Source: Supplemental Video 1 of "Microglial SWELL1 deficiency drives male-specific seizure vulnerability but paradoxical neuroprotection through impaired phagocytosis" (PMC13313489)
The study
The authors delete SWELL1, the essential subunit of the volume-regulated anion channel (VRAC), from mouse microglia, and test what this does to seizures, to the brain afterwards and to microglia in culture.

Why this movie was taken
It is one of a pair (Videos 1 and 2) from a functional test of the deletion, comparing control and SWELL1 knockout cells. The files do not say which genotype is in this one. Purified primary microglia from 2- to 7-day-old mouse pups are filmed in a culture well by phase contrast, with no fluorescent marker shown, in a single focal plane at 20x. The protocol is one image every 2 min: about 10 min in isotonic artificial cerebrospinal fluid, then distilled water is gently added to make it 30% hypotonic (about 200-215 mOsm/L), with imaging continued for about 30 min more. The printed clock runs from 0 to 42 min; "Hypo" marks hypotonic medium. One panel; no scale bar.

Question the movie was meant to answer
Do the size and shape of the microglia change after the medium is made hypotonic, and how do any changes develop over time?

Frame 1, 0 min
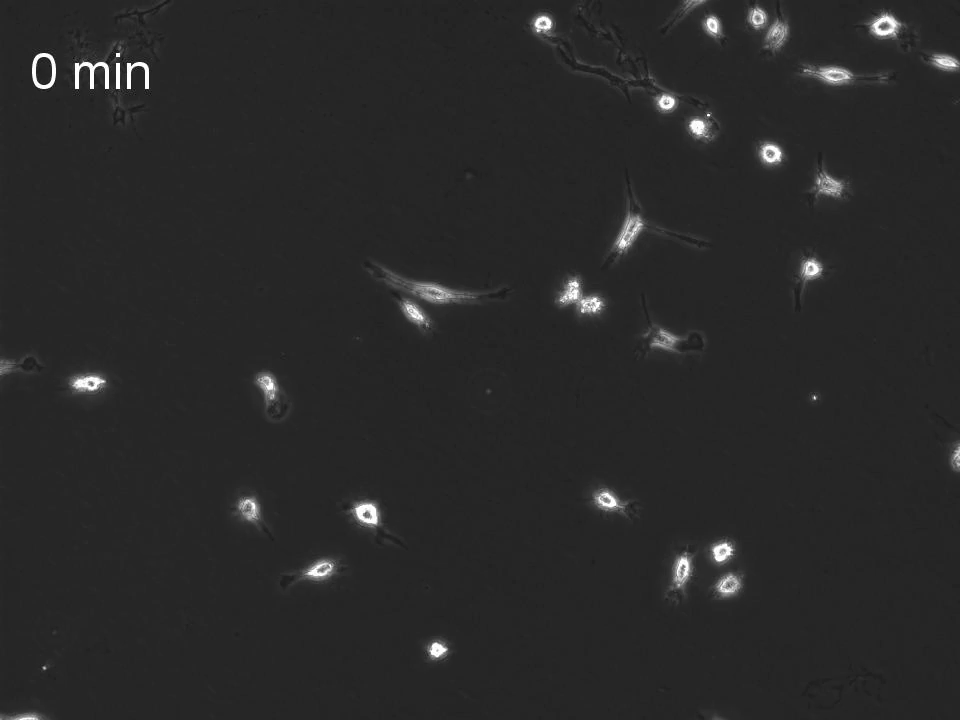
These are isolated mouse microglia, the brain's resident macrophages, resting in isotonic medium before the osmotic challenge. Their water-permeable membranes let cell volume follow the balance of solutes inside and outside, while ion pumps and transporters hold that balance steady. Dilution should draw water in within minutes. In many cell types, swelling then opens VRAC, a channel of LRRC8 subunits that needs SWELL1. Chloride and small organic osmolytes leave through it, potassium exits through its own channels, and water follows, so the cell shrinks back: regulatory volume decrease. The experiment asks how far this recovery depends on SWELL1; this movie's genotype is not given.

At baseline the population is already mixed. Some microglia are spread into two- or three-armed forms with long, thin processes, some have a compact body with one short process ending in a flattened, phase-dark lamella, and others are nearly round with short spiky protrusions. Thick, rounded bodies shine with strong phase halos, while thin, spread cytoplasm looks dark. Two touching cells are coarsely granular, perhaps vacuole-laden or unhealthy. Each cell must therefore be compared with its own starting shape, and since phase contrast shows outline and relative thickness, volume can only be inferred.

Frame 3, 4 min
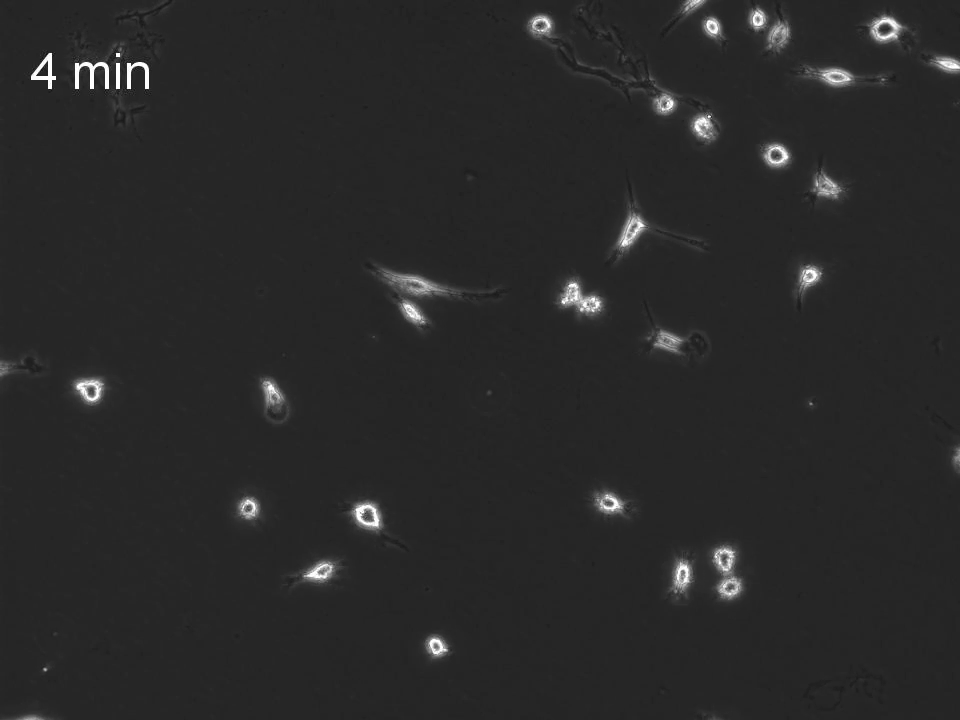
The microglia are still in isotonic medium, and they are already remodelling on their own, so shape change alone will not be evidence of an osmotic response. One cell withdraws its slender tail within the first 2 min and is a compact, spiky round body by 4 min. Another changes from an elongated to a rounder outline, and one of two neighbouring round cells extends until they almost touch. In the large spread bipolar cell, the thick cell body slides toward one end while the process tips stay nearly in place; the bipolar cell near the upper edge keeps its body centred. The three-armed cell holds its form.

Such fast, unsynchronised changes fit actin-driven protrusion and adhesion turnover with myosin contraction, as known from other motile macrophages, though neither is labelled here. Several round bodies also widen, with a larger dark centre inside the halo. Fixed specks on the well floor stay equally sharp, so a focus shift is an unlikely cause; the cells may be flattening, or already swelling slightly after the change of medium. A dilution response should instead appear as an abrupt step across the field.

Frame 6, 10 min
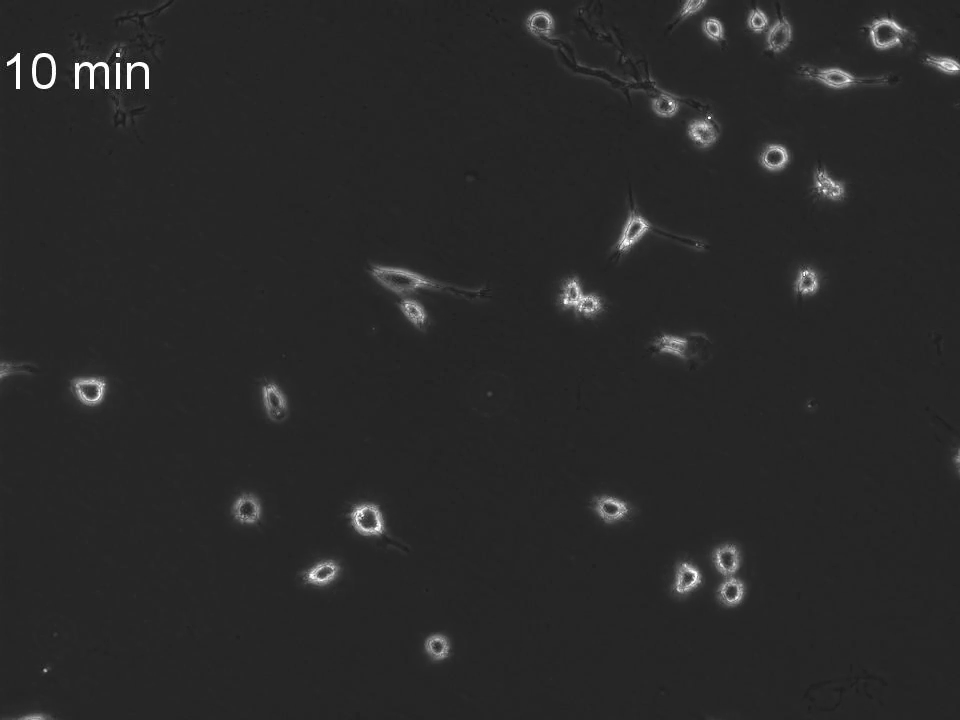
The microglia are pulling in their processes while the clock still shows no "Hypo" mark, so the baseline is drifting toward rounder, broader cells before any marked dilution. Several cells lose a tail or short arm, and one compact cell draws its phase-dark lamella almost completely back into its body by 8 min. The cell that carries a broad, rounded lamella at one end loses its long upper arm between 6 and 8 min, and the large bipolar cell shortens one process as its body shifts toward the other end. One round-bodied cell keeps its tail, and the three-armed cell loses only a little length.

Adhesion release with actomyosin contraction probably drives the retraction, perhaps as a stress response to the change into artificial cerebrospinal fluid or to cooling or pH drift; none of these was measured. Many round bodies also go on widening while their halos thin, a gradual trend since the start. Fixed specks on the well floor stay sharp, so flattening or slow swelling is more likely than focus drift. Because many cells already widen and retract together, synchrony alone will not identify the osmotic response; a change in rate after dilution would be stronger evidence.

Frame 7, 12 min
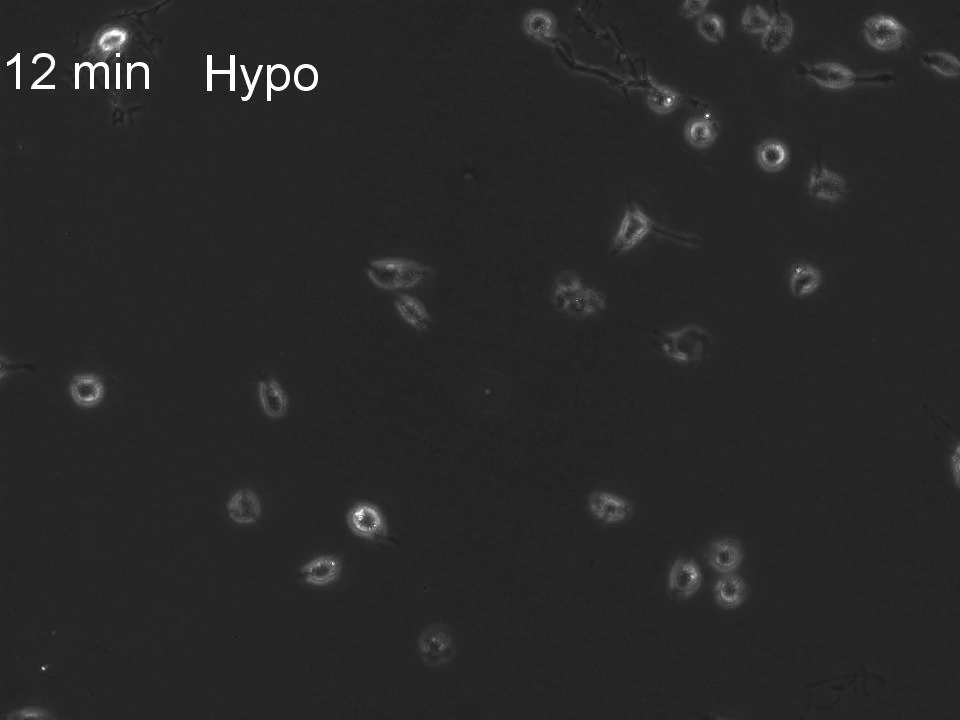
The microglia are swelling in the first "Hypo" frame: dilution has probably drawn water in faster than solutes could leave. Within this one interval, bodies across the field become broader and smoother, typically by about a quarter in outline and in nearly every cell that can be separated from its neighbours. Many short surface spikes disappear, as expected if membrane folds and fine protrusions are taken up to cover a larger volume. The granular pair becomes pale and puffy, with separate vacuole-like lobes. Most cells also lose phase contrast, consistent with diluted cytoplasm; added water can disturb the phase optics, but fixed specks stay sharp, so defocus alone is unlikely.

Process loss accelerates too. The large bipolar cell loses nearly all its remaining long arm and becomes a plump lens, and the lamella-bearing cell becomes a rounded ring. The three-armed cell keeps one long process while its thin upper arm nearly vanishes, and the upper bipolar cell keeps both arms while its body widens, so swelling does not require complete retraction. This abrupt step stands out from the earlier drift. A bright cell newly present near the upper edge probably floated in with the added water. Recovery, the step linked to VRAC, cannot be judged yet.

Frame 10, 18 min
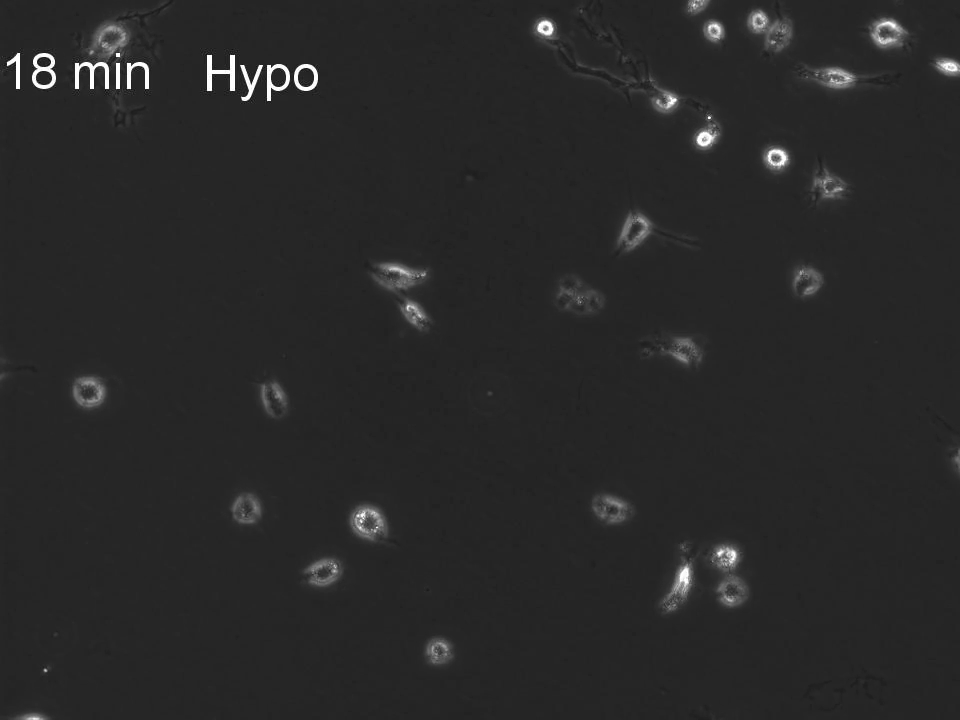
Many microglia are now shrinking back while the medium stays hypotonic, as expected if they are losing chloride, potassium and organic osmolytes and water is following. Several round cells at the upper right become smaller and regain strong halos, some from 14 min and most steeply between 14 and 16 min; by 18 min their outlines are narrower than just before dilution. A cell low in the field follows more slowly, and the upper bipolar and lens-shaped cells slim down. This resembles regulatory volume decrease. In other work, normal mouse microglia recover from a 30% hypotonic step within 15 min and need LRRC8A to do so (PMC9304177). Cells that simply round up and thicken could look similar.

Recovery is uneven: many oval and flattened cells hardly change, and the granular pair stays pale and lobed while its outline shrinks by little more than a tenth. Polarity also returns in three cells. The ring-shaped cell pushes a ruffled, phase-dark extension out of one side. An oval cell beside the round pair becomes a narrow, bright spindle with a protrusion at both ends by 16 min. The three-pointed cell at the right lengthens its shortened points again in nearly their old directions. Actin-driven spreading has therefore probably restarted. Partial recovery does not reveal the genotype, since SWELL1-independent routes or residual channels could contribute.

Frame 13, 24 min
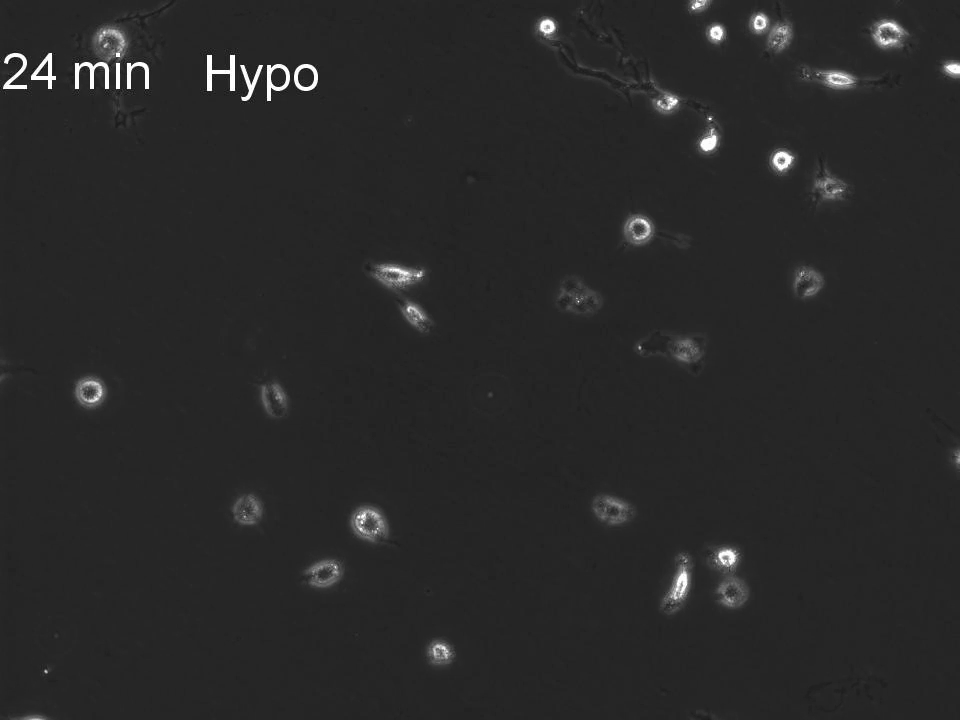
Volume recovery has slowed and become cell-specific, and the microglia now differ more in shape than in any shared swelling. A few round cells keep condensing: the upper cell of the round pair and one low in the field become smaller and brighter step by step. This fits continued solute and water loss, but rounding up would look similar. The cell at the far left instead changes in a single step between 20 and 22 min, from a broad, flat-edged outline to a compact ring. Many oval and flattened cells barely change, so they may be near a new steady volume or not recovering. The granular pair stays pale and lobed, but its outline narrows slowly, which suggests some late loss of volume or simple retraction.

The cell that kept a long process also rounds abruptly between 20 and 22 min, reducing its shorter arm to a thread while the long one shortens only partly. With no new dilution marked, contraction and adhesion release probably explain these sudden steps better than fresh water entry. Nearby, the former ring-shaped cell does the opposite, widening its phase-dark lamella and flattening its body, which supports restarted actin-driven spreading. A bright round cell also grows small surface bumps, possibly blebs or short protrusions.

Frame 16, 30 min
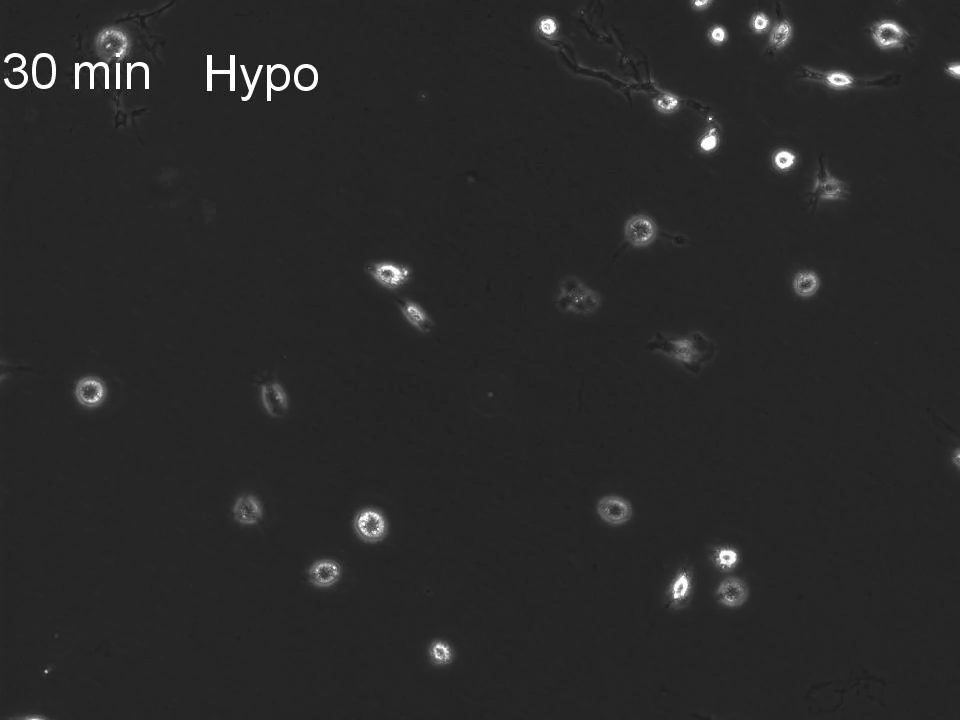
The microglia are now rounding up in a cluster of sudden steps, while volume change has largely faded as a shared response. Between 26 and 28 min the large oval cell loses its tail and becomes a round, bright ring, and a pale flattened cell tightens into a smaller oval. Between 28 and 30 min three more contract: the lens-shaped cell, which had been the large bipolar cell, draws in both ends and becomes a bumpy, bright ring; a notched cell on the right becomes a small ring; and an oval cell at the lower left turns rounder. The upper bipolar cell differs, keeping both flat arms while its body condenses between them. So many abrupt shape changes long after dilution point to adhesion release and actomyosin contraction, perhaps prompted by a shared disturbance, though continued solute and water loss could add to the shrinking outlines. These cells had therefore not settled.

Polarity was also temporary in the spindle cell, which shortens steadily and loses its end protrusions. The former ring-shaped cell instead stays spread and shifts lamella toward its opposite side. The round cell with the long process widens and dims while staying round, so it may be flattening or swelling. The granular pair stays pale, and its outline is now about a quarter smaller than at its widest in hypotonic medium.

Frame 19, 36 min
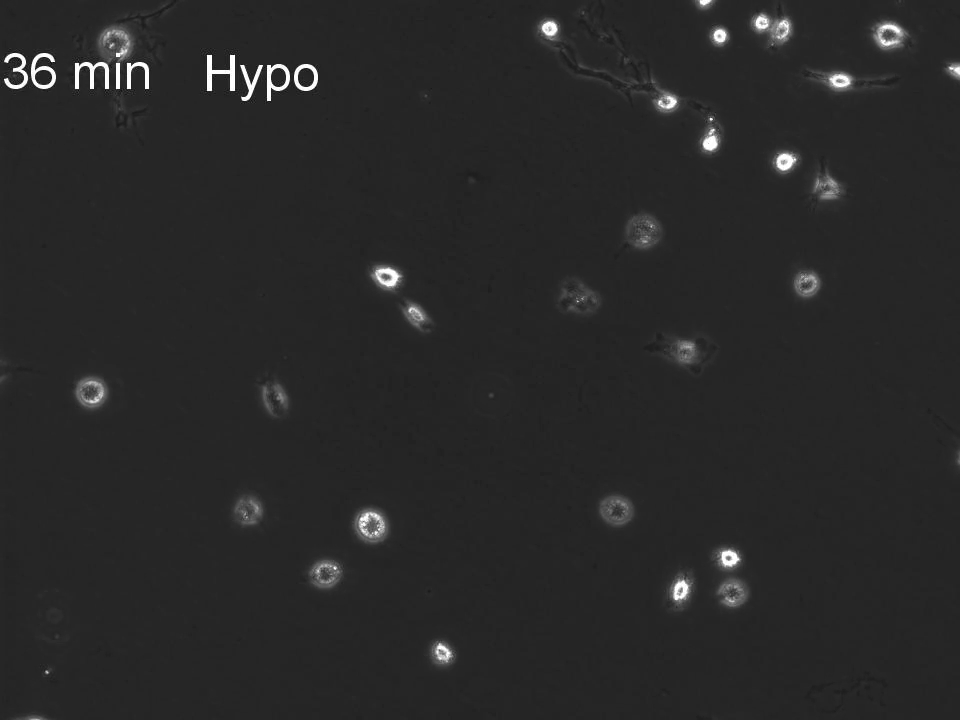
Most microglia now hold nearly constant outlines in the hypotonic medium, but a few rounded cells drift the other way and grow wider and paler. The round cell with the long process draws in its bulb-tipped arm, mostly between 32 and 34 min, leaving a short nub that is gone by 36 min, while a faint thread persists on the other side. Its body began to widen before the arm was absorbed and is now about a fifth wider in diameter than at 24 min. Returned cytoplasm and membrane can explain only part of that, so flattening or renewed swelling of this cell remains possible. The pale oval cell that tightened at 28 min also becomes rounder and broader again.

Other cells contract. The spindle cell shortens a little more into a small oval ring, and the former lens-shaped cell of the left-hand pair loses its surface bumps and tightens into a smoother ring by 34 min. Ongoing cortical actomyosin contraction probably drives both. The former ring-shaped cell keeps its lamellae at both ends while its central body becomes more compact, so adhesion and spreading persist there. The granular pair stays pale and lobed, with its outline now nearly steady.

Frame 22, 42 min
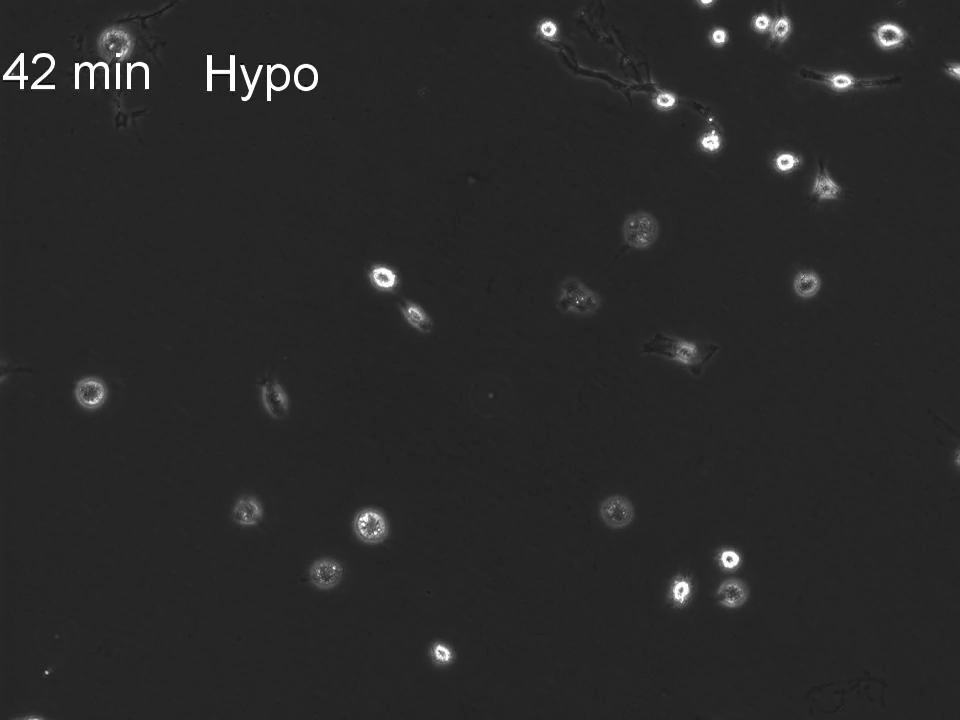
The microglia end the recording with mostly steady outlines in hypotonic medium, and there is no second field-wide wave of swelling or shrinkage. A minority still change. The lower-left oval cell, which had rounded by 30 min, becomes wider, rounder and paler, and the pale cell above the spindle becomes a dim round disc. The round cell that had absorbed its arm stays broad and pale with its thin thread, hardly widening further. These cells could be flattening or slowly regaining water; a single focal plane cannot separate the two. The granular pair stays pale and lobed to the end, about a quarter smaller in outline than at 12 min.

Local remodelling continues. The former ring-shaped cell extends its lamella on one side and draws the opposite one into a more angular edge, so actin-driven spreading still works in diluted medium. A bright round cell beside the branched processes becomes lobed from 40 min, perhaps by blebbing, and the upper cell of the lower-right group loses spikes and becomes a smoother ring.

Overall, abrupt swelling was followed by strong shrinkage in some cells and little in others, mostly within about 6 min, then by individual rounding, spreading or late widening. Without measured volumes or a known genotype, this cannot show how much recovery depended on SWELL1.

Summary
Microglial volume follows the balance of water and solutes across the membrane, while actin, myosin and adhesions set cell shape. After swelling, cells can lose chloride, organic osmolytes and potassium, with water following. VRAC, which needs SWELL1, is one chloride and osmolyte route; in other work, mouse microglia without LRRC8A recover poorly from a 30% hypotonic step (PMC9304177).

From 0 to 10 min, in isotonic medium, many microglia already withdrew processes, rounded and gradually broadened. At 12 min, the first "Hypo" frame, bodies broadened abruptly, typically by about a quarter in outline, surfaces smoothed and the granular pair became pale and puffy, as expected for rapid water entry. Several cells, many of them at the upper right, then became smaller and brighter by 18 min, most steeply between 14 and 16 min, consistent with regulatory volume decrease. Others stayed broad and pale.

After about 20 min, cells rounded or spread individually, with a cluster of five sudden contractions between 26 and 30 min, probably through adhesion release and contraction. From 36 to 42 min most outlines were steady, but a few rounded cells grew wider and paler.

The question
Partly answered. Size and shape do change: a shared broadening appears within the 2 min between the 10 and 12 min frames. By 18 min several round cells have outlines narrower than just before dilution, while many oval or flat cells have barely shrunk; sudden rounding or spreading follows through 30 and 42 min. Rounding and broadening began before dilution, however, so only the abrupt step at 12 min is well tied to the hypotonic medium, and it coincides with the disturbance of adding water. Fixed specks on the well floor stay sharp, so focus drift is not the main cause. Area in one focal plane is not volume, and halo width depends on thickness, so shrinkage could partly be rounding. In the paired movie, round cells keep enlarging until about 18 to 20 min, processes bead, and many cells are still swollen at 30 min. The faster recovery here fits the SWELL1-containing member of the pair, but the genotype is not labelled and the two cultures also started with different shapes, so this is an inference.

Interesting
1. Neighbouring cells diverge. In the lower-right round pair, the upper cell ends small and bright while its partner stays broad and pale. This could reflect different osmolyte release or adhesion. The divergence is clear, its cause is not. Test: single-cell volume imaging with VRAC current recording or LRRC8A staining.

2. A three-pointed cell at the right shortens its points by 10 min, swells, then by 18 min extends them again in nearly the original directions. Its upper point never fully disappears, so remaining adhesions or retraction fibres may guide the regrowth. Its body condenses again by 42 min. I am fairly sure of the shape and unsure of the mechanism. Test: image labelled membrane, actin and adhesions through dilution.

3. The former three-armed cell rounds at 22 min, then becomes about a fifth wider in diameter by 36 min while growing paler. It began widening before it absorbed its last arm. Flattening or failing volume control could explain this. The widening is clear, the volume change is not. Test: confocal height or calcein volume imaging.

4. The granular pair becomes pale and lobed and never regains its halos, although its outline shrinks by about a quarter between 12 and 30 min. Failed volume control, vacuole swelling or dying cells could explain this, but only two cells show it. Test: viability dye and lysosome markers, with return to isotonic medium.

